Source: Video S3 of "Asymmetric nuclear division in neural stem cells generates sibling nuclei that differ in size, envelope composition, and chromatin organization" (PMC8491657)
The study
The authors film neuroblasts (neural stem cells) from third-instar Drosophila larval brains, which divide asymmetrically into a large self-renewing neuroblast and a smaller ganglion mother cell. They ask how the nuclear compartment is handled during division, using live markers for membranes, nuclear contents and the spindle, plus electron microscopy.

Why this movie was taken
It is part of the basic description of unperturbed division. The neuroblast expresses NLS::5GFP, a nuclear-targeted GFP used to test the nuclear/cytoplasmic diffusion barrier, and Cherry::Jupiter, a spindle marker. No drug or RNAi is mentioned. Left panel: NLS::5GFP (white). Middle: Cherry::Jupiter (white). Right: merge, NLS::5GFP blue/cyan, Cherry::Jupiter red. Surrounding cells also carry signal. Spinning disc confocal; whether intact brain or culture is not stated for this movie. The clock gives time relative to anaphase onset (zero), from -10 min 38 s to 27 min 58 s; 109 frames, about 21 s apart if evenly spaced. Scale bar 5 µm.

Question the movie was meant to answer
How is the nuclear marker distributed within the neuroblast over the course of division, and if this changes, when?

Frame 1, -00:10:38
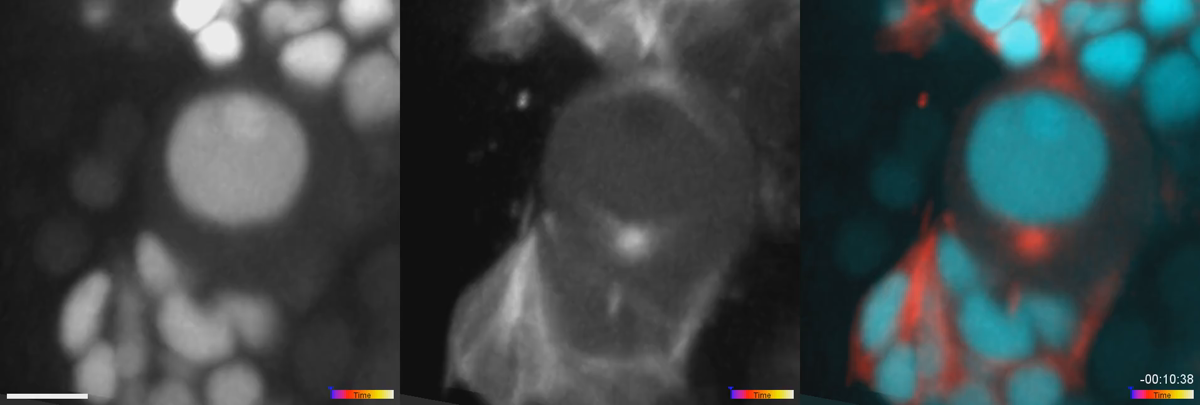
The large cell is a neuroblast, about 13 µm across, amid smaller cells that probably include its progeny, ganglion mother cells and neurons. Its nuclear envelope separates nucleoplasm from cytoplasm. Five linked GFPs (about 135 kDa) are too big to diffuse readily through nuclear pores, so NLS::5GFP stays nuclear only while importins load it and the envelope holds it. Its distribution therefore reports import plus barrier integrity. Cherry::Jupiter binds microtubules and shows centrosomal asters and, later, the spindle. The movie asks when this barrier opens, whether the marker then equalises through the cell, and when and where it is concentrated again as the neuroblast divides unequally.

Some ten and a half minutes before anaphase, the barrier is working: NLS::5GFP fills a smooth, round nucleus nearly 9 µm wide, while the surrounding cytoplasm is almost dark. A slightly brighter patch inside, where Jupiter is depleted, is probably the nucleolus, suggesting that it has not yet disassembled. One strong Jupiter focus beside the nucleus marks an active centrosome nucleating microtubules; a second is not clearly resolved, though Jupiter is also enriched at the opposite side of the cell. No spindle has formed, so the cell is in late interphase or early prophase. Which pole is apical cannot be assigned yet.

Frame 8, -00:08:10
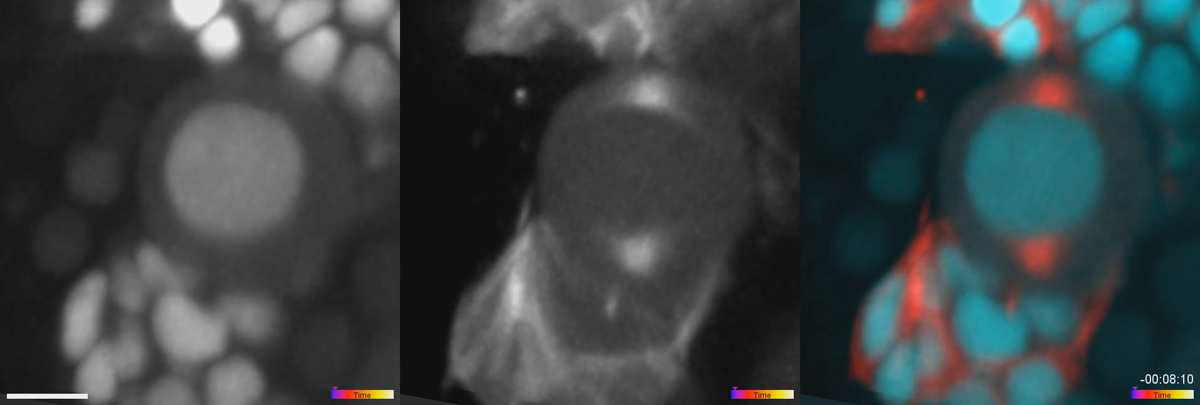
The neuroblast has entered prophase, and its nuclear barrier is leaking slowly while the nucleus remains a distinct compartment. NLS::5GFP falls by roughly a fifth inside the nucleus, starting within the first minute, while the surrounding cytoplasm gains by about a quarter to a third. Neighbouring nuclei hold their label, and bleaching cannot explain a cytoplasmic gain, so the marker is probably escaping through pores that are losing their selectivity as mitotic kinases begin dismantling them, perhaps with slower import. The sharp, nearly round nuclear edge argues against a large rupture. The presumed nucleolar patch fades early, consistent with nucleolar disassembly.

Meanwhile, the second centrosome becomes a strong microtubule organiser: Jupiter's diffuse enrichment opposite the first aster condenses into a bright focus, and the nucleus flattens slightly beneath it. The two asters now flank the nucleus, setting up the spindle axis, with no microtubules evident inside. In other larval neuroblasts the apical centrosome stays active through interphase and the basal one regains its aster as mitosis nears (PMC5419478). Here the late-strengthening aster faces away from the clustered small cells. If those cells are earlier progeny, it is probably apical, the reverse of that order, unless its centrosome was simply out of the plane before. The next furrow can settle which pole is basal.

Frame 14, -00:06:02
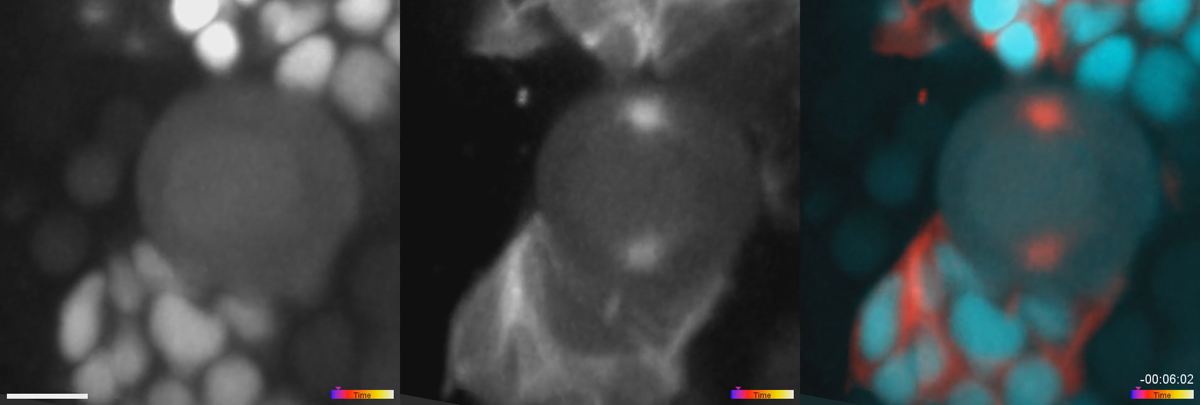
The neuroblast has lost most of its nuclear diffusion barrier. After the slow leak, NLS::5GFP drains steeply while the cytoplasm brightens all the way to the cortex. The nucleus goes from about three times the cytoplasmic level to about 1.4 times within two minutes, leaving a faintly richer patch where it stood. Neighbouring nuclei keep their label, so this is regulated release within one cell. Free diffusion would even out the marker in seconds, so loss over minutes, with the nuclear outline still recognisable, favours progressive disassembly of many pores over one large tear. The lack of a local jet adds little, because frames 21 s apart could miss one. This does not show that the nuclear membranes have gone: in fly embryos, perforated membranes persist around the spindle. The residual patch could reflect incomplete equilibration, weak chromatin binding, a remaining matrix, or a membrane-bounded space with fewer organelles.

Both asters remain strong, and the one nearer the cortex moves inward, shortening their separation from nearly 10 to about 8.5 µm. Jupiter now looks more even across the nuclear region, probably as soluble Jupiter, perhaps with tubulin, enters. No spindle fibres are resolved, so this is around prometaphase onset.

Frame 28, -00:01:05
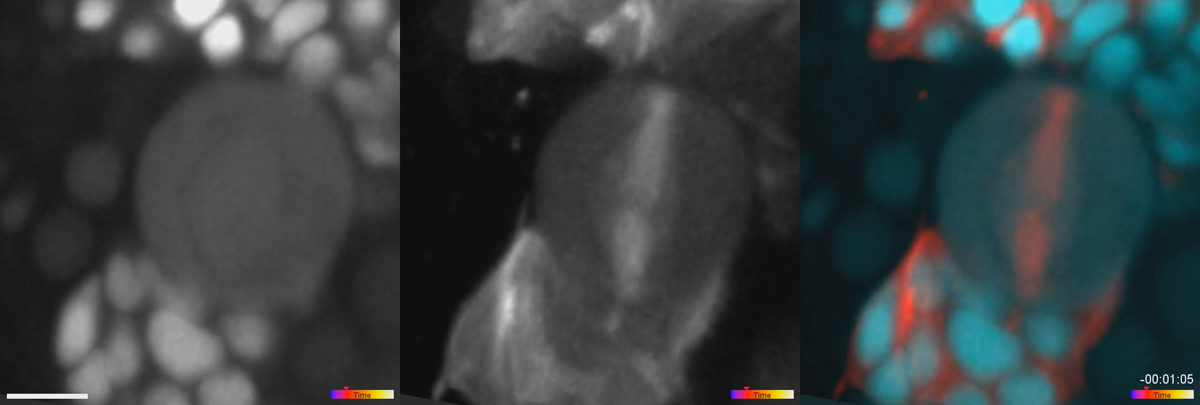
The neuroblast has built its spindle through the former nuclear region and is close to metaphase, with NLS::5GFP now spread almost evenly through the cell. The asters first come to within roughly 7 µm of each other. Once Jupiter-labelled fibres bridge them, by about -4 min 30 s, the poles separate again until the spindle spans about 12-13 µm, nearly cortex to cortex. This fits outward sliding of antiparallel microtubules and pulling by cortical dynein.

From about -2 min a weak Jupiter gap, probably where the unlabelled chromosomes align, divides the spindle into unequal halves. The longer half lies away from the smaller cells clustered against the neuroblast. In other neuroblasts the longer half is apical, but the furrow must test that here.

The residual nuclear patch never quite disappears. It weakens until about -4 min, then levels off some 15-30% above the flanking cytoplasm while its outline narrows from a rounded patch to a lens around the spindle. A difference that stops shrinking for minutes is hard to explain by slow mixing alone. The former nuclear space probably stays a distinct but open compartment, bordered by porous membranes or simply holding fewer organelles; either way, the marker is not strongly retained.

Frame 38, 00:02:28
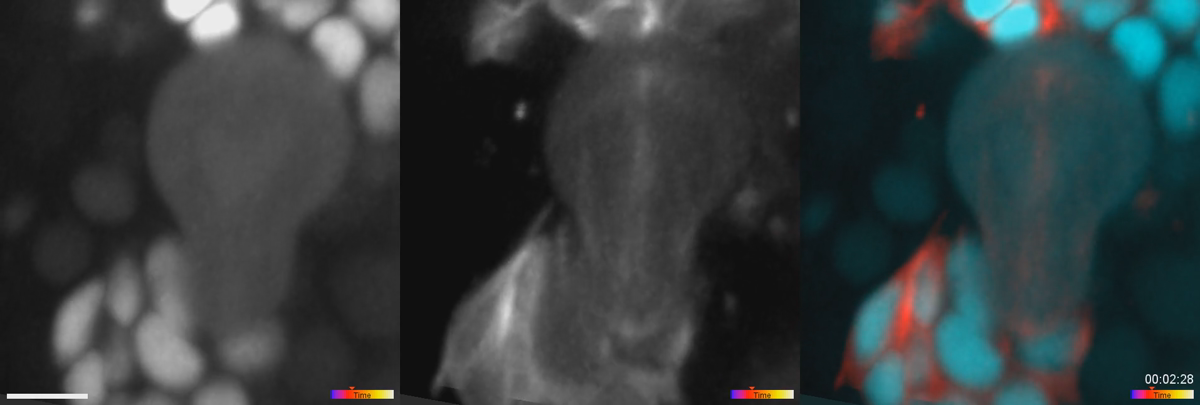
The neuroblast has entered anaphase and begun asymmetric cytokinesis, yet neither future daughter has started to concentrate NLS::5GFP. At time zero the Jupiter gap is lost as the spindle halves open into splayed fibres, consistent with sister chromatids separating (the chromosomes are unlabelled). By 42 s the spindle is barrel-shaped. Its polar bundles then fade, probably as kinetochore fibres shorten, leaving a long midline bundle and finer fibres along the flanks of the neck, probably central-spindle and peripheral microtubules.

The cell lengthens from about 14 to 18 µm. Its sides draw in from roughly 1 min 24 s, leaving a 7 µm-wide column beside a 12.5 µm bulb. The smaller side faces the clustered cells, supporting the earlier apical-basal assignment. Elsewhere, myosin clears first from the apical cortex, letting it expand while the basal side contracts.

The faint NLS::5GFP domain stretches with the spindle and becomes funnel-shaped, but its contrast stays slight, so effective import and retention have not resumed.

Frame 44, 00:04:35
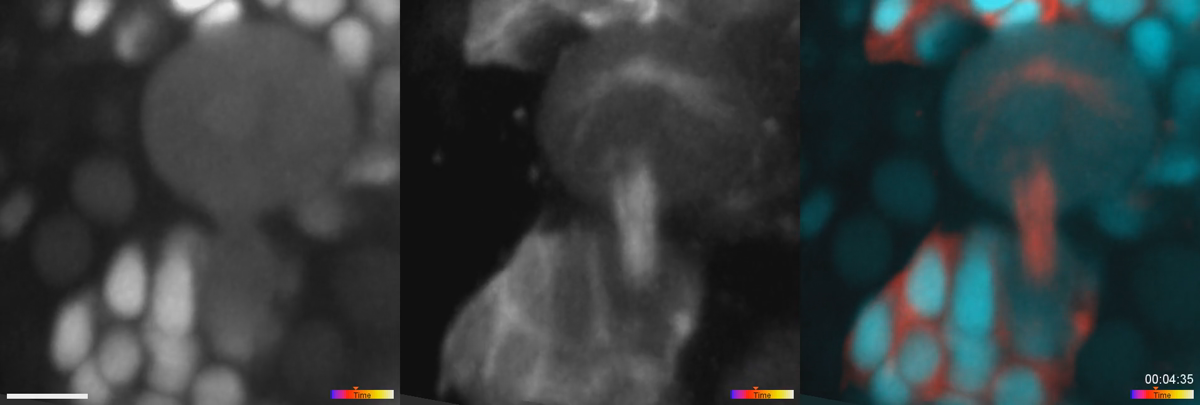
The neuroblast is completing its unequal furrow and reorganising its microtubules for mitotic exit, while NLS::5GFP remains largely cytoplasmic. The neck narrows from about 7 to roughly 3 µm, leaving a 13 µm renewed neuroblast above a ganglion mother cell about 6 µm wide; this confirms that the longer half-spindle went to the large, apical daughter. The peripheral and midline fibres are gathered into one dense Jupiter rod through the neck, probably antiparallel central-spindle microtubules compacted by the contractile ring and bundling proteins. The two cytoplasms still appear connected.

From about 2 min 49 s, the apical aster spreads into an arc capping a Jupiter-poor region, probably where chromatin is being enclosed in a new nucleus. The funnel-shaped NLS::5GFP domain fades, and by 4 min 35 s a very faint rounded patch lies beneath the arc, possibly the first renewed retention. The ganglion mother cell cannot be judged, because a neighbouring labelled nucleus overlaps it.

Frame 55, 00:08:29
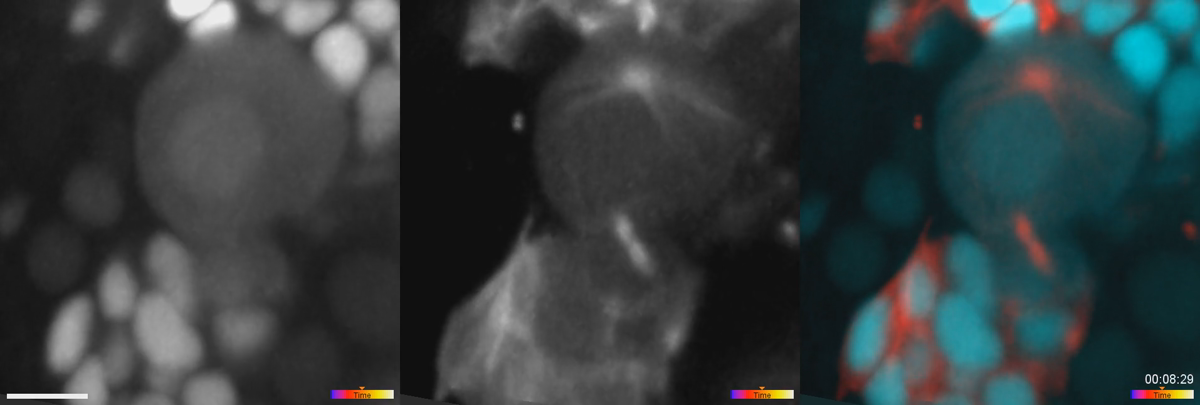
The neuroblast has re-formed a nucleus that selectively holds NLS::5GFP, confirming that the earlier faint patch was the start of renewed retention. From about 6 min the patch gains contrast and a clear edge, growing from roughly 4 µm to about 5.5 by 6.5 µm, still smaller than the pre-mitotic nucleus. Jupiter stays low where NLS::5GFP rises, which fits a sealed envelope with working pores importing one protein and excluding the other. The growth is probably driven by import and added membrane, though a small focal shift could contribute. The nucleus is only about 1.7 times as bright as the cytoplasm, against about five times before mitosis, so reloading is slower than the release before anaphase.

The apical arc gathers into a compact aster with fibres draped over the nucleus, consistent with an apical centrosome that stays active into interphase. The central-spindle rod shortens from about 7.5 to 4 µm and thins to about 1 µm as the ring closes, becoming midbody-like; abscission is not shown. Overlapping cells still prevent a reliable reading of the ganglion mother cell nucleus.

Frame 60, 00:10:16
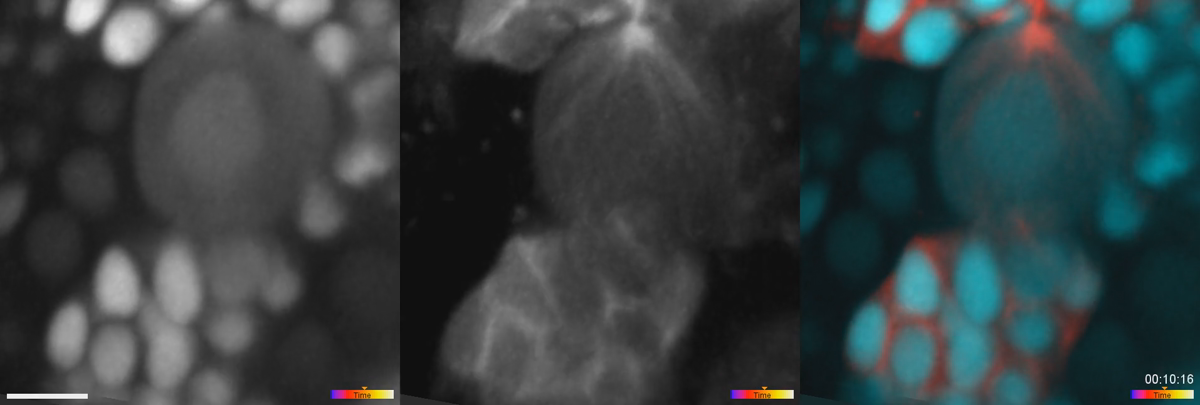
The renewed neuroblast keeps its new nucleus sealed and importing, while its microtubules turn from division to an interphase-like array. NLS::5GFP stays modestly above the cytoplasm inside a clear edge, and the nucleus enlarges only slightly, to about 5.7 by 6.8 µm. Much marker remains outside, so reloading is still incomplete.

The apical aster moves about 2.5 µm outward to lie near the cortex, and its Jupiter fibres lengthen down both flanks of the nucleus. The nucleus follows partway and becomes egg-shaped, narrower toward the aster. This probably reflects cortical dynein pulling on the centrosome, with microtubules linking it to the envelope.

The midbody-like rod dims steadily and is only a short remnant by 10 min 16 s, consistent with disassembly of the last central-spindle bundle. Neighbouring nuclei enter and leave the plane, however, so defocus may contribute, and abscission remains unproven. A rounded NLS::5GFP patch beneath the remnant could be the ganglion mother cell reloading its nucleus, but overlap leaves that uncertain.

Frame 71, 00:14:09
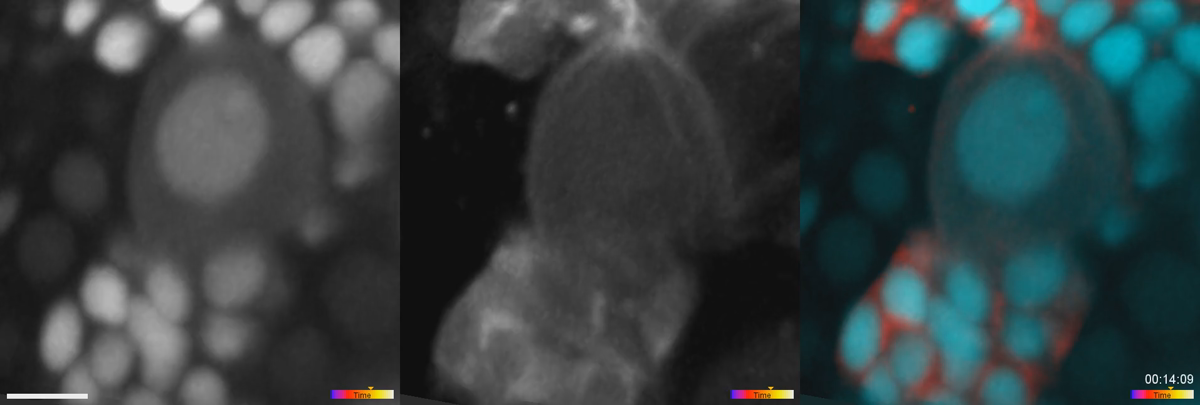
The renewed neuroblast is reloading its nucleus faster than the nucleus expands. NLS::5GFP rises inside while the surrounding cytoplasm dims, and the nucleus grows from about 5.7 by 6.8 to 7 by 8 µm, roughly 1.7-fold in volume if ellipsoidal. Growth would dilute a fixed pool, so the rising nuclear signal points to continued importin-driven uptake behind a sealed envelope. The opposite change in the cytoplasm makes a focal shift an insufficient explanation. Cytoplasmic marker is still clearly present, so recovery remains incomplete 14 minutes after anaphase onset.

The nucleus also loses its pointed end and rounds up, probably as it swells and pulling from the aster eases. The apical Jupiter focus stays at the cortex but weakens somewhat, and its fibres now curve around the nucleus and beneath the cortex, an interphase-like array.

The midbody-like remnant is no longer detectable by about 11 min 40 s. Just below its former site, a rounded NLS::5GFP patch becomes more distinct, strengthening the case for a reloading ganglion mother cell nucleus, though overlap persists.

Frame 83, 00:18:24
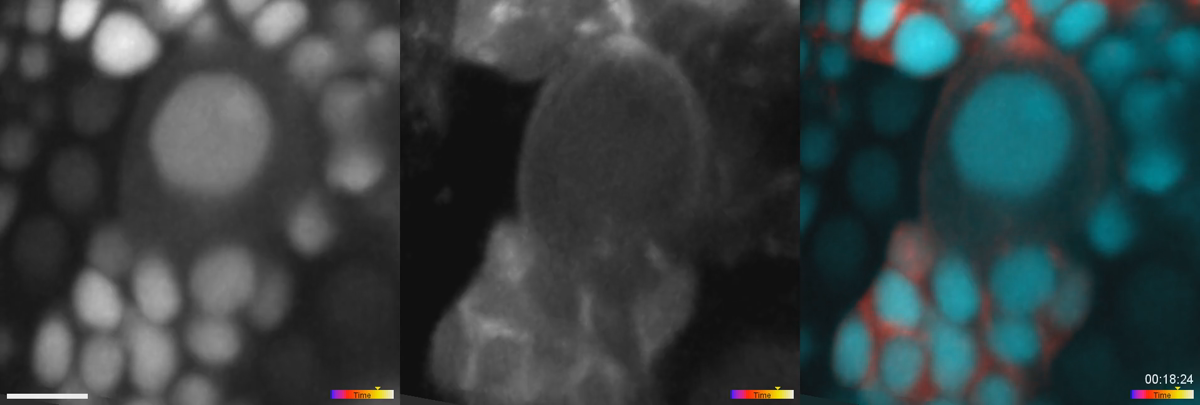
The renewed neuroblast keeps loading NLS::5GFP while its nucleus nearly stops growing. The nucleus rounds from about 7 by 8 to 7.5 by 7.8 µm, only some 10% more volume if ellipsoidal and still short of the pre-mitotic 9 µm. NLS::5GFP nevertheless rises gradually inside as the cytoplasm dims, so import continues against a retaining envelope. The pools are separating, but visible cytoplasmic marker leaves recovery incomplete at 18 minutes.

A small, slightly richer NLS::5GFP patch persists within the nucleus, already faintly present at 14 minutes. It resembles the pre-mitotic patch and is probably a nucleolus reassembling as ribosomal RNA synthesis resumes, though no nucleolar marker confirms this.

Jupiter remains enriched at the apical cortex, with fibres following the cell margin around the nucleus, so the interphase-like array is stable. The candidate ganglion mother cell nucleus stays distinct without a clear further gain; neighbouring nuclei shift through the focal plane, so its reloading cannot be timed.

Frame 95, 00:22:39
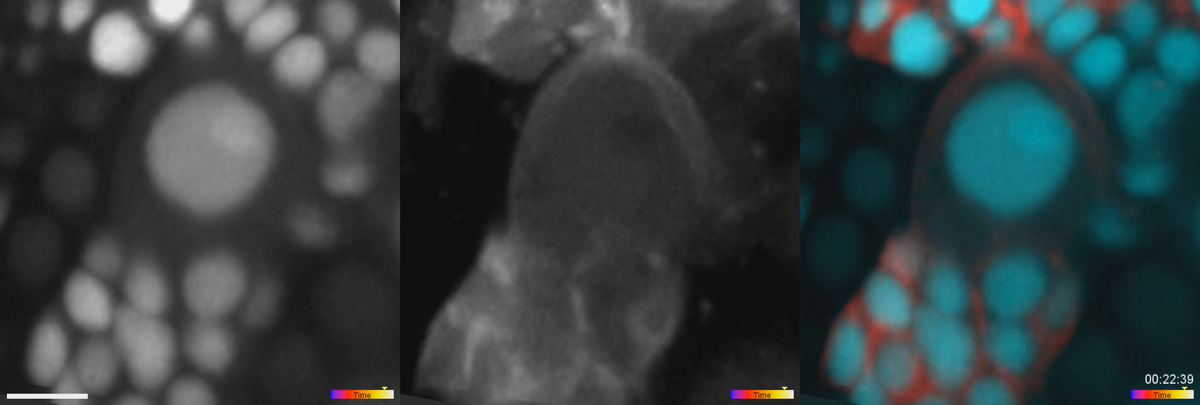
The renewed neuroblast keeps importing NLS::5GFP, now more slowly, while the presumed nucleolus inside becomes better defined. The slightly richer NLS::5GFP patch, vague at 18 minutes, sharpens into an off-centre domain about 2-3 µm wide, resembling the pre-mitotic one, and Jupiter is depleted there. The basic NLS probably gives the reporter weak affinity for nucleolar RNA, and the patch may grow as ribosome production resumes. It gains contrast before 22 minutes, so the focal shift around that time cannot explain all of its sharpening.

The nucleus widens only slightly, to about 8 µm across, and the focal shift, which abruptly changes neighbouring nuclei, may account for much of that. NLS::5GFP rises by about a tenth in the nucleoplasm until about 22 minutes and then levels off. Faint marker remains in the cytoplasm, so net import is slowing towards a balance with leakage and new synthesis.

Jupiter stays concentrated at the apical cortex, and fibres from there become clearer along one flank of the nucleus, so the apical centrosome still organises an interphase-like array. No second aster or spindle appears. The ganglion mother cell remains unresolved.

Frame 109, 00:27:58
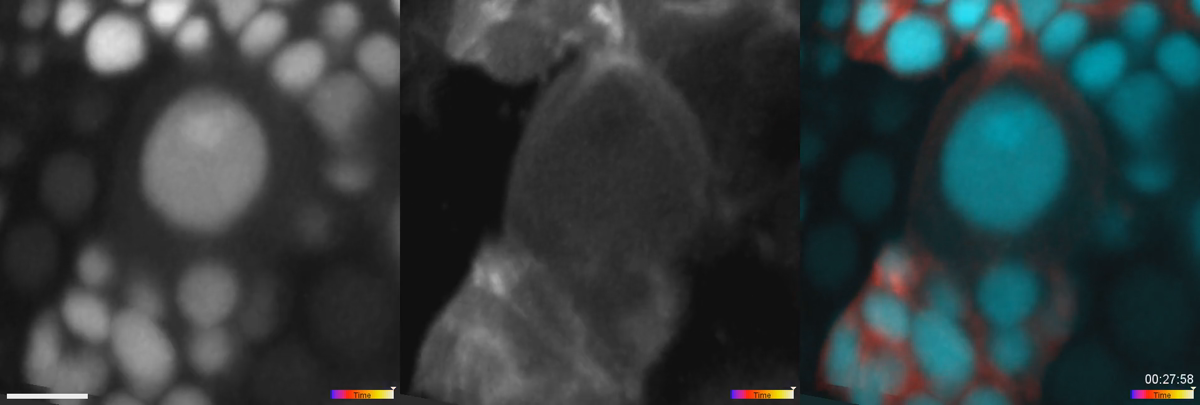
The renewed neuroblast has settled into an interphase-like steady state, with NLS::5GFP held in the nucleus and no clear further gain over the last five minutes. Faint cytoplasmic marker remains, so uptake now probably roughly balances leakage and new synthesis.

The nucleus lengthens slightly along the apical-basal axis, from about 8.2 to 8.9 µm, while staying near 8 µm wide, which brings it close to its pre-mitotic size. Its basal end tapers near 23-24 minutes and rounds again without losing label, so the envelope deforms but does not rupture. The inner patch persists and coincides with a Jupiter-poor spot, as before mitosis, strengthening its reading as a nucleolus.

Jupiter fibres fan from the apical cortex like a tent over the nucleus, with no second aster, so the next division has not visibly begun. Overall, the neuroblast releases its marker within minutes before anaphase but needs some 20 minutes to reload it. The candidate ganglion mother cell nucleus stays distinct, but its timing remains unresolved.

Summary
The neuroblast keeps NLS::5GFP nuclear by importin-driven uptake across an intact envelope, opens that barrier for mitosis, then rebuilds it. At -10 min 38 s the marker fills a round nucleus, at about five times the cytoplasmic level. A slow leak is already visible over the next minutes; loss steepens from about -8 min, and the marker is largely dispersed by -6 min, while asters flank the nucleus. A Jupiter-labelled spindle then forms through the former nuclear region, which stays slightly richer in marker, and is near metaphase by -1 min 5 s. Anaphase starts at zero, and an unequal furrow yields a large apical neuroblast and a small basal daughter by about 4 min 35 s.

A faint patch then marks renewed retention, and a clear nucleus is present by 8 min 29 s. It grows and loads until about 22 min, then changes little to 27 min 58 s, as the apical centrosome organises an interphase-like array.

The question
The neuroblast's NLS::5GFP is nuclear before mitosis (-10 min 38 s), leaks slowly at first, spreads through the cell mainly 6-8 min before anaphase, and is almost even at -1 min 5 s, with a faint lens around the spindle some 15-30% above the flanking cytoplasm. Retention resumes at about 4.5-6 min, is clear at 8 min 29 s, still partial at 14 min 9 s, and near its final level from about 22 min, when the nucleus is again about five times as bright as the cytoplasm.

The movie answers this clearly for the renewed neuroblast and only partly for the ganglion mother cell, which neighbouring nuclei obscure. It shows that the diffusion barrier is lost and restored. On its own it cannot show whether nuclear membranes persist, because they are unlabelled.

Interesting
1. The nuclear patch left after release never fully disappears: it narrows into a lens around the spindle near metaphase and becomes funnel-shaped in anaphase. A companion movie of the same study, with a membrane marker, shows a membrane boundary of similar shape enclosing the spindle at these stages, so the patch is probably the interior of a leaky, membrane-bounded nuclear space. Confidence is high for the domain and moderate for its border; why the marker is slightly richer inside (organelle exclusion or weak binding) is unknown. Imaging both markers in one cell, photobleaching and electron microscopy would test it.

2. The neuroblast releases the marker over about four minutes, with a steep phase of about two, but needs some 15-20 minutes to reload, while its nucleus grows from about 4 to about 8 µm. Import capacity may limit nuclear growth. Confidence is high for the timing and low for the causal link. Reducing importin or membrane supply while measuring nuclear volume in three dimensions would test it.

3. The compact early aster lies basally, although the apical centrosome is the usually active one in other neuroblasts (PMC5419478). The apical one may have been diffuse or out of plane, or the usual order may differ here. Confidence is low. Volumetric imaging with a centriole marker and an apical polarity marker through several cycles would settle it.

